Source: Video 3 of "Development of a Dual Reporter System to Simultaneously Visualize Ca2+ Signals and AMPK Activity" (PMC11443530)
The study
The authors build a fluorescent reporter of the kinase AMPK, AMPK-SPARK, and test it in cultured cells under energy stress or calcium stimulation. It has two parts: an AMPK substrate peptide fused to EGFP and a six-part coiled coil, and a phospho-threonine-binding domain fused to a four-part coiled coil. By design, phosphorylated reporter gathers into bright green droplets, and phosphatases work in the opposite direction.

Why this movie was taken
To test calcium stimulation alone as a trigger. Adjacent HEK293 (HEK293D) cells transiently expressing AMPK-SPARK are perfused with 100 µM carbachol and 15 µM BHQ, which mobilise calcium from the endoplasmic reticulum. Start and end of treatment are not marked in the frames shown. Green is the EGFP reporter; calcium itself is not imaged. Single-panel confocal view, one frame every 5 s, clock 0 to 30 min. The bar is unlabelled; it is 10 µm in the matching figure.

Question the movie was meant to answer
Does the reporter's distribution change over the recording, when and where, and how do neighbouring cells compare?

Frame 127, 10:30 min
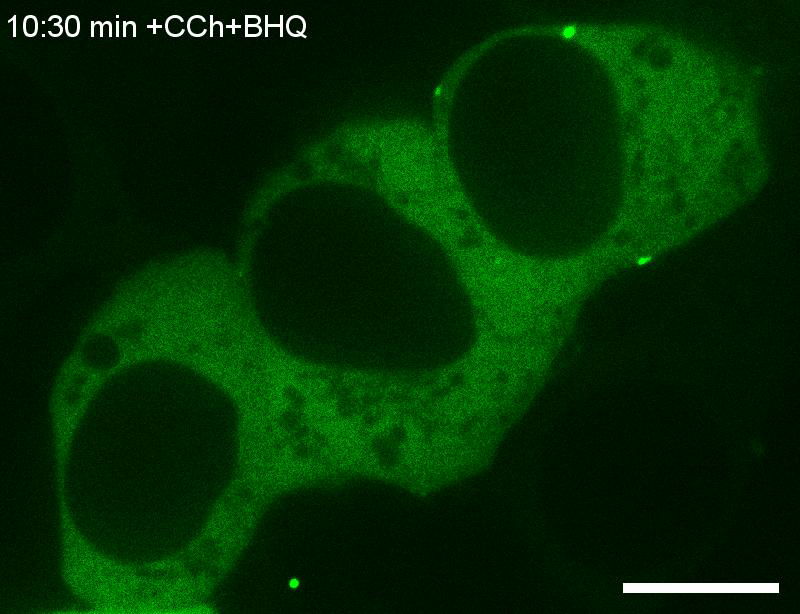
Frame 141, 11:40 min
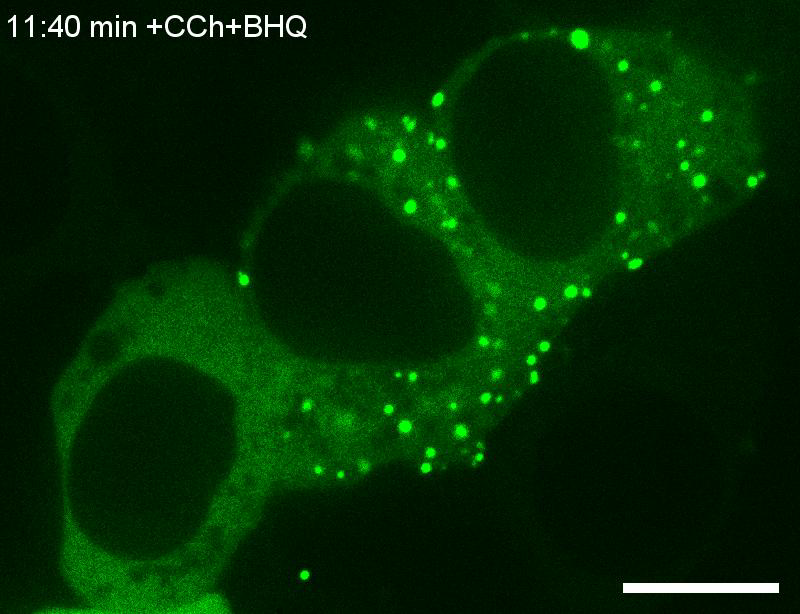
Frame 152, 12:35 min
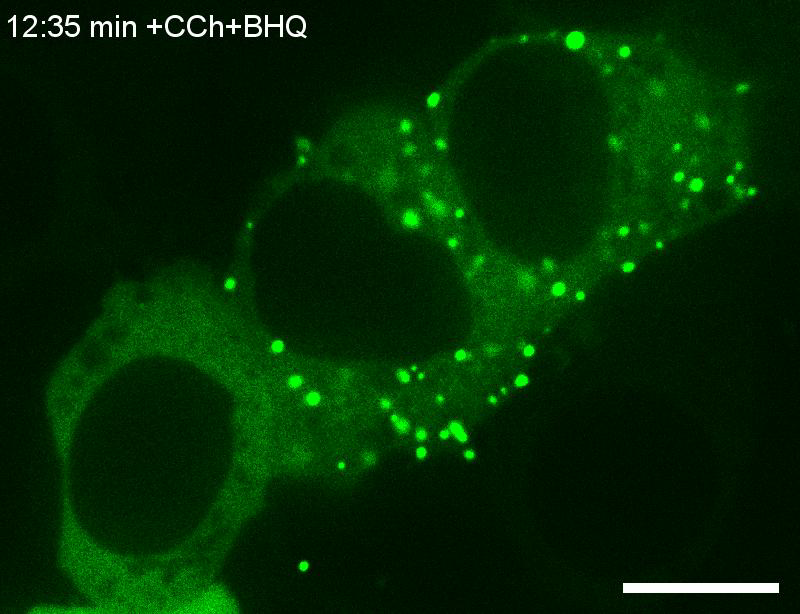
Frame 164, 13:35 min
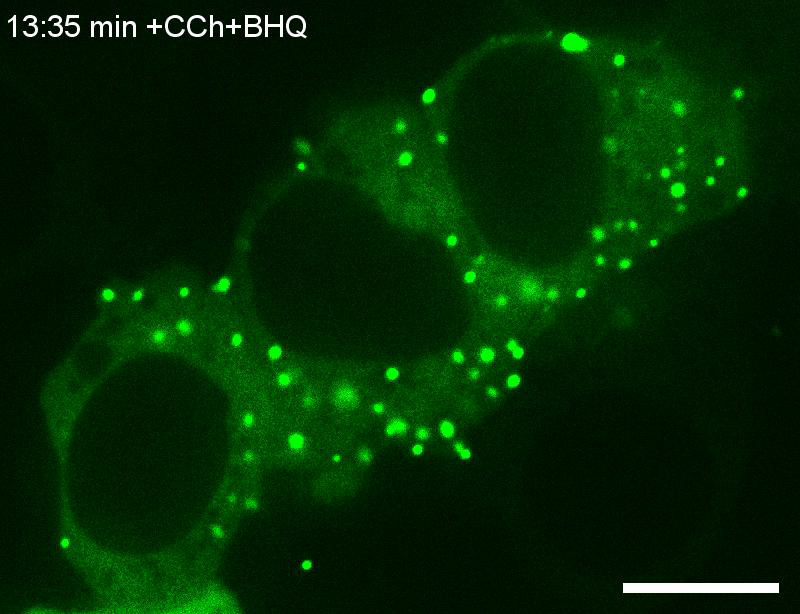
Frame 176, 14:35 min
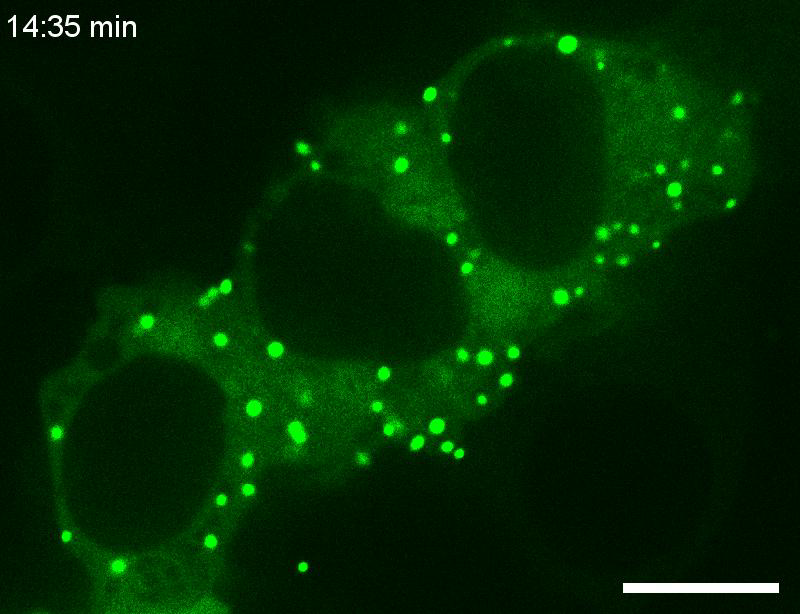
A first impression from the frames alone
Cells that condense later also seem to condense more slowly. Seen in frames and notes: once started, the far and middle cells fill with droplets in about 15 s each (10:40-10:55, 11:15-11:30). The near cell takes about 50 s (12:45-13:35), and the bright cell's dispersed signal falls over about 80 s (13:45-15:05). The notes report the order but not this link between lag and transition speed. Established: a signal ramping through a sharp threshold crosses it more gradually if the ramp is slow. Inference: the stagger may mostly reflect each cell's own net phosphorylation rate (calcium-CaMKK2-AMPK against phosphatases, divided by substrate pool). A spreading trigger alone would delay cells without needing to slow them. Four cells, one seen only as a strip, make this a hypothesis.

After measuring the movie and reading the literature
One late-responding cell forms reporter droplets more slowly
Of three neighbouring cells given the same calcium-mobilising drugs, the last one to form kinase-reporter droplets (1 of 3) also took about two to six times longer to fill with them; one slow cell cannot establish a rule, and the paper already plots the curves that show it.

The proposed rule, that cells responding later also change more slowly, rests on 1 slow cell of 3 measurable, and the tests that would establish it (many cells, calcium in the same cells, graded stimulus) cannot be run on these files.

Three neighbouring HEK293 cells carrying a reporter that gathers into droplets when phosphorylated were given carbachol and BHQ from 7:00 to 14:00. Droplet counts reach half their rise at 640, 678 and 783 s in the far, middle and near cells, and take about 11, 16 and 70 s to go from 10 to 90%. The share of signal in bright droplets gives 30, 39 and 71 s. The near cell is clearly slower. The far and middle cells overlap within error, and by loss of dispersed signal the later middle cell is as fast or faster. The fourth case, the bright strip, fails: it dims at 10:00 without droplets, slides out of view, and its fall straddles the end of treatment.

The near cell's slowness is not a general focus shift, since debris beside it stays sharp, though thinning exaggerates its dispersed-signal fall. Its droplets are born one by one at scattered sites and then brighten about as fast as the far cell's. It makes fewer droplets at similar brightness and section area, which speaks against dilution by a larger substrate pool.

A slower climb to the clustering threshold could explain late start, slow crossing and few droplets, but it is untested. Bright-fraction widths agree with width proportional to lag after a dead time; with three points and two parameters this shows consistency only, and counts fit poorly. Figure S9 shows 2 HeLa cells with similar calcium rises, one early and fast, one late and slow, which hints at a step after calcium; masking of droplets by bright calcium signal is possible there. Video 6 does not support the link: rho 0.2, 0.63 and -0.8 within episodes. Videos 1 and 2 are too coarse. Chance pairing or section geometry remain about as likely together.

The paper reports the staggering and plots these cells' counts in Figure 2D, where cell 3 is visibly later, shallower and lower. It does not state a lag-speed link in the passages read, and searches found no paper that does for this reporter type. What is left is a hypothesis drawn from already published curves. A useful test: many cells, a red calcium sensor and 5 s sampling.

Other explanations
1. Chance pairing (about 30%): lag and speed set by separate cell properties that coincide in 1 of 3 cells. For: n=3, ranking swapped by dispersed signal, Video 6 inconsistent. Against: Figure S9 shows one further such pair. Not excluded.
2. Geometry and section (about 20%): the near cell presents a thin perinuclear section with few droplets, which move in and out of plane and smear its count. For: signal falls before droplets appear; droplets blur. Against: births are spread over frames 151-168 and debris is stable.
3. Slower calcium rise or drug arrival in the near cell (about 10%). Calcium was not imaged. In Video 6 calcium half-rises spread by about 0.4 min between cells in the ATP+BHQ episode at 11 min but by 2.3 min in the BHQ-only episode; there the cell with the latest calcium (cell 4) did not have a slow droplet rise (168 s against 150-324 s). A pure delay would not slow the transition by itself.
4. Substrate-pool dilution: disfavoured. The near cell is not brighter, and Figure S3 finds expression does not correlate with cluster count (supplement text; HeLa, 2-DG, so a different setting).
5. The strip as a fourth slow cell: rejected; movement out of frame.

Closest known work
Nearest, opened: PMC11443530 (the source). Same cells, same staggering, same count curves. Left as new: only the explicit statement and measurement that the latest cell is also the slowest, in 1 of 3 cells.
PMC12632607 (PINK1-SPARK; opened at selected passages): same reporter design, single-cell heterogeneity as a motive; the passages returned contain no lag-speed relation.
PMC13161187 (review of single-cell AMPK reporters) and PMC13159163 (condensate nucleation kinetics): abstracts only, not opened.
A 'variable-delay, snap-action' apoptotic switch, where delay and speed are uncoupled, is recalled from memory; search did not find it and the id I tried could not be opened, so it is an untested lead.

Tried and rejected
Fixed-box dispersed-signal fits: unstable for the near cell because it thins and moves; one fit diverged. Strip as a fourth cell: rejected. Growth of single droplets: 14 far, 8 middle and 6 near births tracked; near droplets reach about 10,000 units within 15-20 s of detection, similar to far, while middle climbs to about 13,000-16,000, so no clear slower growth per droplet. Ranking in Videos 1 and 2: frame interval too long. Video 6: early counts are confounded by calcium-driven brightness (some lags negative), so its failure to support the link is weak evidence too. Not possible here: calcium in these cells, many cells, graded stimulus.

